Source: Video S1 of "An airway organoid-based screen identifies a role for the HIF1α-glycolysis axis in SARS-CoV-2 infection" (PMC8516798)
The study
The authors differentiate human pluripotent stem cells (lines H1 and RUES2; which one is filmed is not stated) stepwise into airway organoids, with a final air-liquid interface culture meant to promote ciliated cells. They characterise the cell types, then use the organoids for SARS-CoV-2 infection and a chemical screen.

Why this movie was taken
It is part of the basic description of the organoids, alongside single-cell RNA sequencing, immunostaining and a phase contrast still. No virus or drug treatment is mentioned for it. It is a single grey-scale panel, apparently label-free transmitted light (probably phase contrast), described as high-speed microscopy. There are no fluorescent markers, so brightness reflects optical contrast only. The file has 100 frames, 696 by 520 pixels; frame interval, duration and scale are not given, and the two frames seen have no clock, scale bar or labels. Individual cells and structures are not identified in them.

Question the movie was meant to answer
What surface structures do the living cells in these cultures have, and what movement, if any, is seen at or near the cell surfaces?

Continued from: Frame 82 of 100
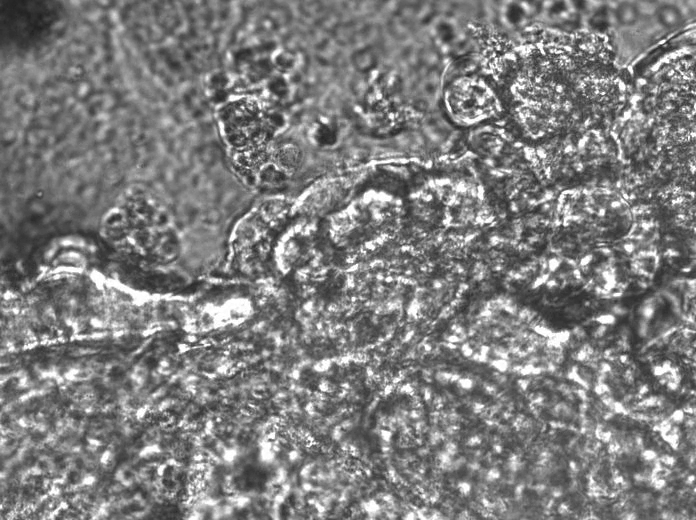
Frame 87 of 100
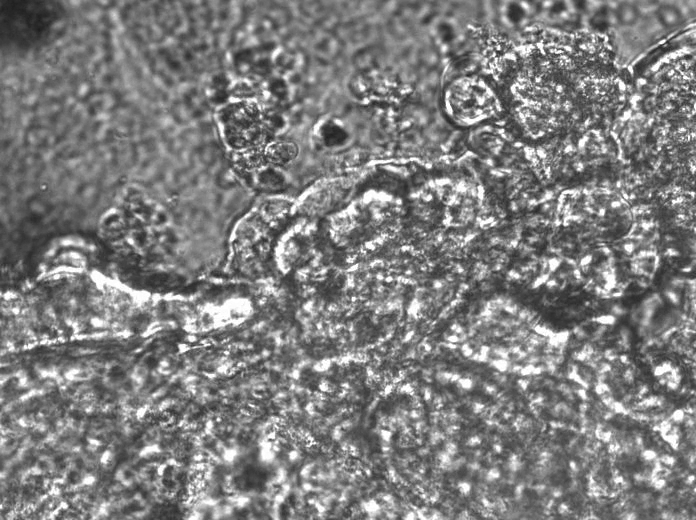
Fluid beside the dome sends a rounded body up the dome's flank again. It appears at the dome's foot at frame 83, climbs in every frame and reaches the edge of the two-lobed clump by frame 87, repeating the climb of about 17 frames earlier. It is probably the same body, which would then have made a full wide circuit; the fastest part, along the tissue, was partly hidden by the resting clump.

Over the dome both shed cells turn almost in place. The dark body's bright outer edge swings to the side away from the crest by frame 84, the same sense as its earlier turns and the eddy. It then rounds into a compact, rimmed profile and changes little after frame 85, another slow phase of uneven tumbling. The granular cell ends as a smaller, crisply rimmed oval against the two-lobed clump.

The granular neighbour becomes a broad outer cap on a thin stem reaching toward the dome's fringe by frames 85 to 86. It had this form near frames 48 and 66 to 68, so about every 18 frames. A fairly coherent mass turning steadily explains the repeat, with or without a mucus tether. The dome's outline stays fixed beneath its fine fringe; ciliary drive remains likely, but strokes are unresolved.

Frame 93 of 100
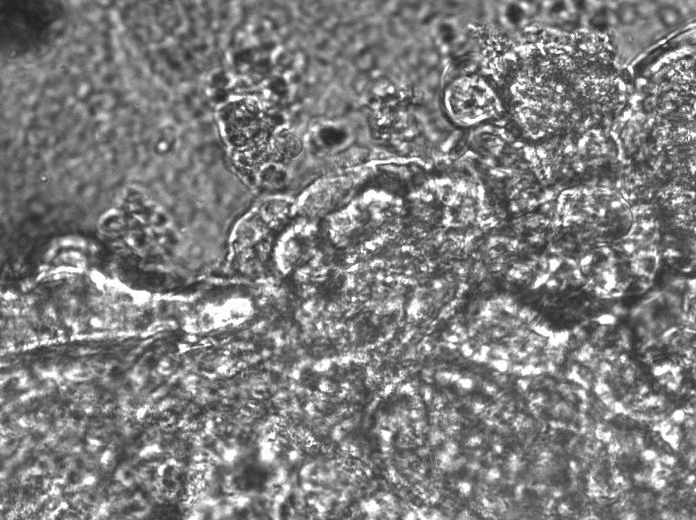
Fluid beside the dome carries the climbing body onto the eddy's return leg again. After passing the flank of the two-lobed clump at frame 88, the rounded body moves away from the dome, first rising and then levelling out by frame 93. It retraces the course of frames 71 to 75 closely, so the flow is steady over many frames, as sustained local pumping by cilia would make it.

The dark shed body holds a compact, rimmed form until about frame 91, then quickly becomes elongated and nearly parallel to the surface, with a small lobe facing away from the crest. This pause followed by a flip again fits tumbling in shear. The granular cell becomes larger, rounder and fainter, as if turning its broad face to view or leaving focus.

The granular neighbour tilts through an elongated form and regathers into a compact mass nearer the dome, so its cap-and-stem shape was transient. Fine upright hairs persist beneath it on the dome's fixed surface; they remain the likeliest drive, with strokes unresolved.

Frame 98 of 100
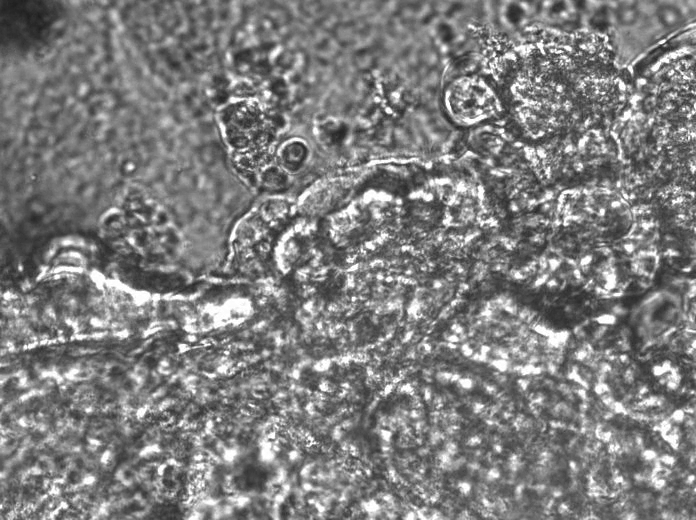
Fluid beside the dome turns the rounded body from the outgoing path back toward the tissue once more. It keeps moving away from the dome, stays level until about frame 95, then bends downward and reaches a point just outside the resting clump's tip by frame 98. The same arc was followed some 20 frames earlier, and a smaller body has already gone fully round the clump, so this repeats an established loop rather than adding a leg. Local ciliary pumping could keep such an eddy turning.

The granular shed cell sinks slightly toward the epithelium and shrinks to a crisp, round rim, as if tilting or returning to focus. The dark body holds its elongated form until frame 97, then becomes paler and lobed, probably starting another flip. The granular neighbour loosens outward into a branched chain of bright granules, as a soft mucus-bound aggregate might. The dome's outline stays fixed beneath its fine hairs, with ciliary strokes still unresolved.

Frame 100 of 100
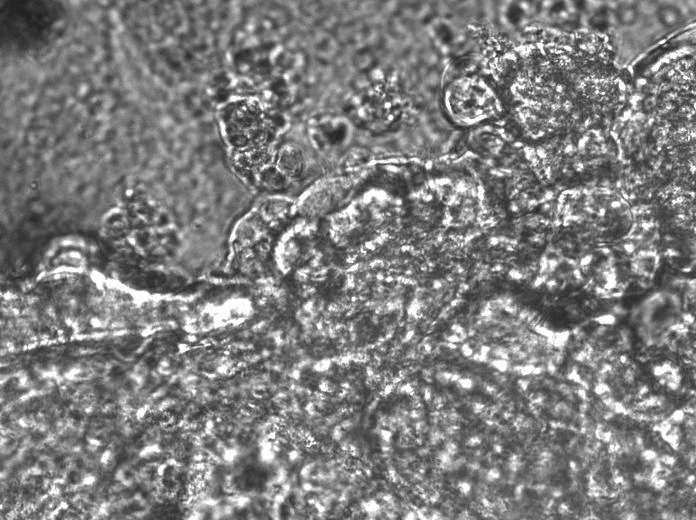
Fluid beside the dome carries the rounded body down to the resting clump's outer tip, where a similar body, probably the same one, stood at frame 80. A wide circuit therefore takes roughly 17 to 20 frames. The body drops almost straight toward the tissue. Simple settling is a poor explanation, because the same body rose earlier.

The dark shed body rounds into a compact, bright-rimmed form, as expected if its flip turned it end-on. The granular cell keeps its rim through frame 99, then becomes a faint oval, probably by tilting or leaving focus. The granular neighbour's branched chain regathers into a broader mass, so it is still loosely bound.

Throughout the movie, the dome has held a fixed outline beneath fine upright hairs while nearby material turned and circulated. At a part of the crest clear of the loose bodies, the fringe flickers about three times as strongly as still, sharper tissue edges, and its pattern is replaced from one frame to the next. Motile cilia best explain this and the local stirring. They probably move too far between frames for a stroke to be followed, so beating is inferred.

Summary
The system appears to be a living airway epithelium that stirs the fluid at its free edge. In native airway, multiciliated cells do this with dynein-driven cilia; here fine hairs fringe a dome whose outline stays fixed through all 100 frames. Loose material above it moved from the start: clumps turned and changed shape by frame 3. What are probably two shed cells tumbled with pauses and flips through frames 14–100; they separated around frames 44–48 and later approached without joining. In the second half the dark one came back to a similar view about every 13 frames. Their granular neighbour, which seemed only to reshape, turned about once every 18 frames in the opposite sense. In the pocket between the dome and a resting clump, particles circulated in a closed eddy: in along the tissue, up beside the dome, back farther out and down again. One body went round the resting clump in about 23 frames (25–48), and what is probably the same body closed a small loop in open fluid in about 10 (54–64), then took a wide path repeated every 17–20 frames (66–100). Local ciliary pumping is the likeliest drive, but cilia on the loose bodies or another source of flow could contribute. Without a frame interval, speeds and beat frequency are unknown.

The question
The movie answers partly. The epithelial surface carries smooth, domed borders, and the main dome has a fringe of fine, upright hairs that look like cilia (seen throughout, fairly well at frames 93 and 100). At a part of the crest clear of loose bodies, the fringe flickers about three times as strongly as still, sharper edges elsewhere, and its pattern is unrelated from one frame to the next, while the cell outline stays still. Beating would produce this, but the hairs probably move too far between frames for a stroke to be followed. Movement near the surface is clear: loose bodies rotate throughout, and particles circulate in a closed loop (14–100). The bristly margin of the large granular cluster, by contrast, is still. Functional motile cilia are therefore likely but not directly resolved; known timing, a faster frame rate and a ciliary marker would be needed. For comparison, other airway cultures grown from human pluripotent cells beat at a median of about 8 per second [PMC10252476].

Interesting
1. Particles go round a closed eddy instead of being transported one way. In human bronchial cultures, circular order in the direction of ciliary beating drives swirls in both senses [PMC5799192], though those lie along the epithelial surface, whereas this one is seen side-on in a pocket. The curved dome and the resting clump could also turn a simple surface current into an eddy. I am confident of the eddy, less so of its cause. Tracking beads and staining basal feet for ciliary orientation would test it.

2. The dark shed cell and the granular neighbour turn in opposite senses, their epithelium-facing sides moving toward each other, and stay nearby. Surface flows may converge beneath them and rise between them, or one may turn the other like a gear; mucus tethers could also hold them. I am fairly sure of the opposite rotation; the cause is a guess. Beads over a cleared dome, mucin staining (MUC5AC, MUC5B) and gentle mucolytic treatment would separate these.

3. Fine striations on the wall of the dark cleft within the tissue also flicker, almost as strongly as the dome's fringe, and a rounded profile nearby changes contrast and form (frames 19, 30, 38, 48, 80–83) while most surrounding tissue holds still. This could be a cilia-lined lumen with loose material stirred inside. I am fairly sure of the changes, unsure that a lumen exists. Confocal stacks with acetylated tubulin and fast imaging focused there would show it; reversibly inhibiting dynein should stop the motion if cilia drive it.

